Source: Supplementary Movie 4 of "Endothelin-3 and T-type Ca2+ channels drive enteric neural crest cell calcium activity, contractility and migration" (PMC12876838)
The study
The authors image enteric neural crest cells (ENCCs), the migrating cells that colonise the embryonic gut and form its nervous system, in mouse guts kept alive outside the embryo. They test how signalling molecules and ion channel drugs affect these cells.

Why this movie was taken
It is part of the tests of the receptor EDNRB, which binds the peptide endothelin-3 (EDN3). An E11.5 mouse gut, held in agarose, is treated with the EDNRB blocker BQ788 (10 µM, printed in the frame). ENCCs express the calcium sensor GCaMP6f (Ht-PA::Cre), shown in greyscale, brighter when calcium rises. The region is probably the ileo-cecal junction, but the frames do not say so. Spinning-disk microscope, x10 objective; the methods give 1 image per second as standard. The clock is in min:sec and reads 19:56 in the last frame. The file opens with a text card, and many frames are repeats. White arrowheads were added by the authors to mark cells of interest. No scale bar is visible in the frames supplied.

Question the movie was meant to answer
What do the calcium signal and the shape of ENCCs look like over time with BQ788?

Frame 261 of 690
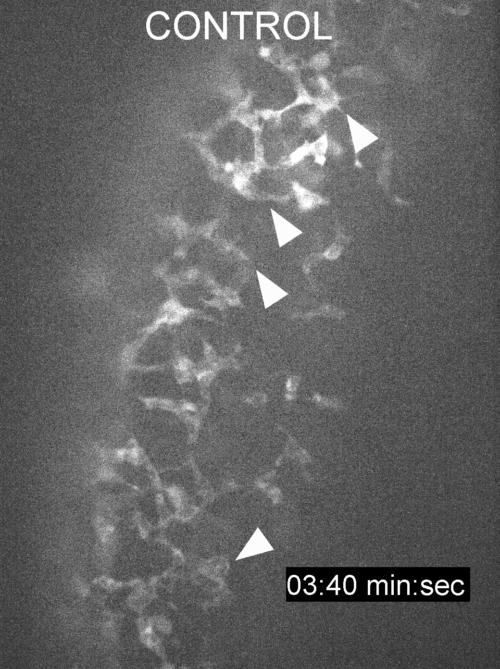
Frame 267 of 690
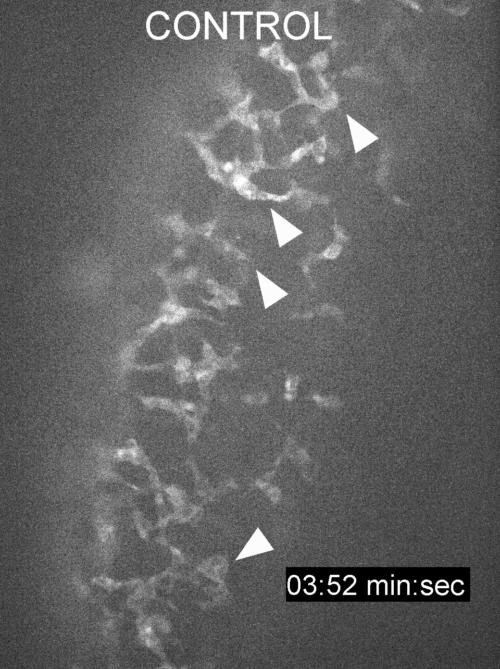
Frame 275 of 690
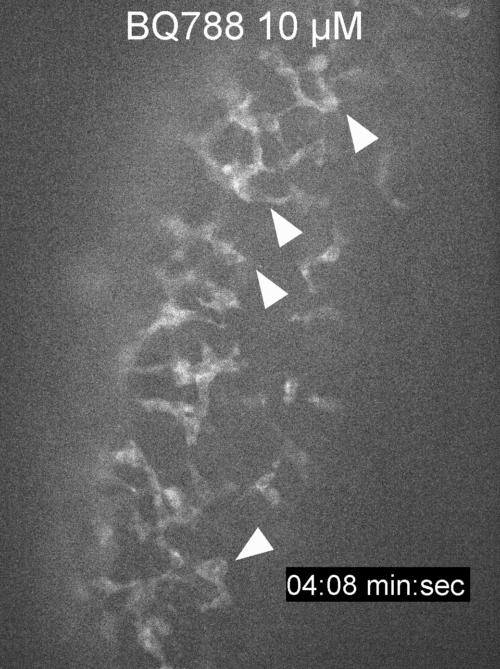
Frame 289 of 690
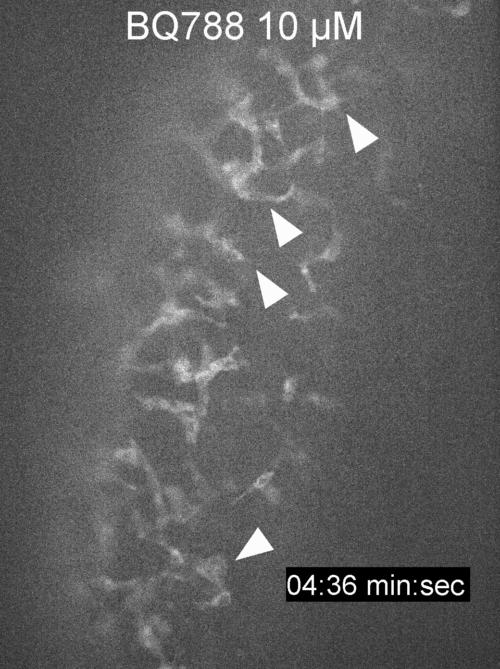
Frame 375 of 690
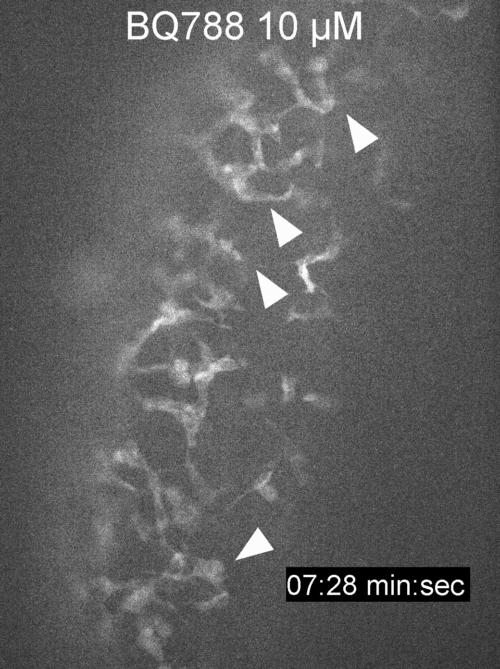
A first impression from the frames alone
Calcium no longer passes to the strand after its tip has withdrawn. Seen: at 03:36-03:48 and 05:40-06:04 firing runs from elongated cell to neighbour to strand. The tip then lies close to the neighbour, clearly so at 08:44. After the strand becomes a stump, the branched cell fires strongly at 16:48 but the stump shows no clear rise through 17:12; it fires separately at 18:48. Inference: retraction may physically disconnect a relay, so shape loss could itself reduce network calcium activity, the reverse of calcium loss causing shape loss. One late trial is weak evidence, and the order may be chance.

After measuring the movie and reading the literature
Failed calcium relay not due to withdrawn tip
A gut nerve-precursor cell's arm did pull back from its neighbour and that cell gave almost no response to one later flash, but the cell between them stayed silent too, and an earlier flash had failed to pass while the arm still reached the neighbour, so this movie does not show that withdrawal broke the relay.

Enteric neural crest cells mostly flash with calcium singly, with rare waves through several cells. The first reader saw two sequences from an elongated cell (E) to a neighbour (N) to a strand (S), then a late E flash that S did not follow after its tip withdrew, and proposed that retraction cut a relay. 

The decisive tests cannot be run: nobody stimulated E repeatedly, cut the contact or blocked gap junctions or P2 receptors, and N never fired strongly after withdrawal. The other movies offered no comparable trio (0 of 4).

The sequences are real. E, N and the strand tip rise in order at 3:36 and 5:44. A circular-shift test gives about 0.001 for the full chain, with windows chosen after looking; E->N alone is 0.08. The strand bridges to N until 9:24 and is broken by 10:20.

The interpretation is not supported. At 16:48 E rises 65 levels, but N, between E and S, stays silent (at most 1.8), though a 10-level N event is detected at 15:44. Contact was not sufficient either: at 0:44, before drug, E fired and neither N nor S followed. The chain completed in 2 of 3 strong E events before withdrawal and 0 of 1 after, no evidence of change. At 8:40 N fired with only a partial strand response.

I think occasional multicellular waves are the likeliest account of the early episodes (about 65%). Cells in other directions joined at 5:44, and the strand's body then led its tip by about one sample. Evidence against is real: at 3:36 the tip led the body, onset rose with distance only at 5:44, a scan test was not significant, and the lower cell also fired after 0:44. The stump shows a faint 4-5 SD rise at 16:56, too weak to interpret. What carries the signal, and why 16:48 stayed local, are untested; lower excitability under EDNRB block and chance both remain possible.

The paper reports the rare waves, the fall in activity under BQ788 and the retraction, shows no significant vehicle effect, and shows ATP raising calcium under BQ788. It does not link retraction to relay loss, and this movie gives no ground to. 

Verdict: observation partly confirmed, omitting N's silence and the earlier failure; interpretation not supported; nothing new remains.

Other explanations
1. Retraction cut a contact relay (first reader), about 5% for the 16:48 failure. For: chain in 2 of 3 strong E events before, 0 of 1 after; tip leads body at 3:36. Against: Fisher p = 1; N silent at 16:48; contact-intact failures at 0:44 and partial at 8:40; faint stump rise. 
2. EDNRB block lowers excitability or spread so the signal fails upstream, about 45% as a contributor, compatible with the best explanation. For: paper's -77% activity, with lower frequency and width (Fig. S5d); responding pixels stayed within 90 px of E at 16:48 against 90 px or more in the three earlier episodes. Against: the 0:44 failure preceded the drug; one late event; E itself fired strongly. 
3. Chance coincidence of independent transients, about 20%. For: scan statistic not significant; E->N alone p 0.08; L fired after 0:44. Against: full chain p about 0.001, post hoc. 
4. Focus or bleaching hid a response, under 5%: baselines fall (N 135 to 113) but N at 15:44 and S at 18:48 are seen. 
5. S refractory, under 5%: it fires at 18:48.

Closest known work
PMC12876838 (opened) is nearest: same movie, same rare waves and process retraction. What it lacks is any link from lost contact to failed spread, and this movie does not supply one, so nothing is left as new. PMC5640625 (passages opened): astrocyte waves use gap junctions near and extracellular ATP far from the source; different cells, no withdrawal. PMC11363105 (passages opened): E11.5 activity resists TTX and it cites Hao et al. 2017; no retraction test found. Hao et al. 2017 (Dev Biol 428:74-87; not opened, known through): spontaneous multicellular waves involving purinergic receptors; whether it treats contact is unchecked.

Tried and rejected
Pair-coincidence and scan statistics. Pair coincidence was above its null in Movie 1 (p 0.002-0.006) and late BQ788 in the main movie (p 0.02), and not in main control (p 0.91), early BQ788 (0.67), Movie 7 control (0.34) or Movie 8 (0.31). The Movie 8 null is saturated at 0.99, and the method misses visible waves, so none is used. The late clustering under BQ788 would go against a simple loss of coordination, if trusted. Onset maps show an outward trend only at 5:44. Flash-triggered retraction after 9:20 was considered: single case, the 3:48 and 6:00 discharges led to none, and the paper shows it in culture. The frame-241 brightness step and the 12:40-15:12 clock gap do not affect the events used.

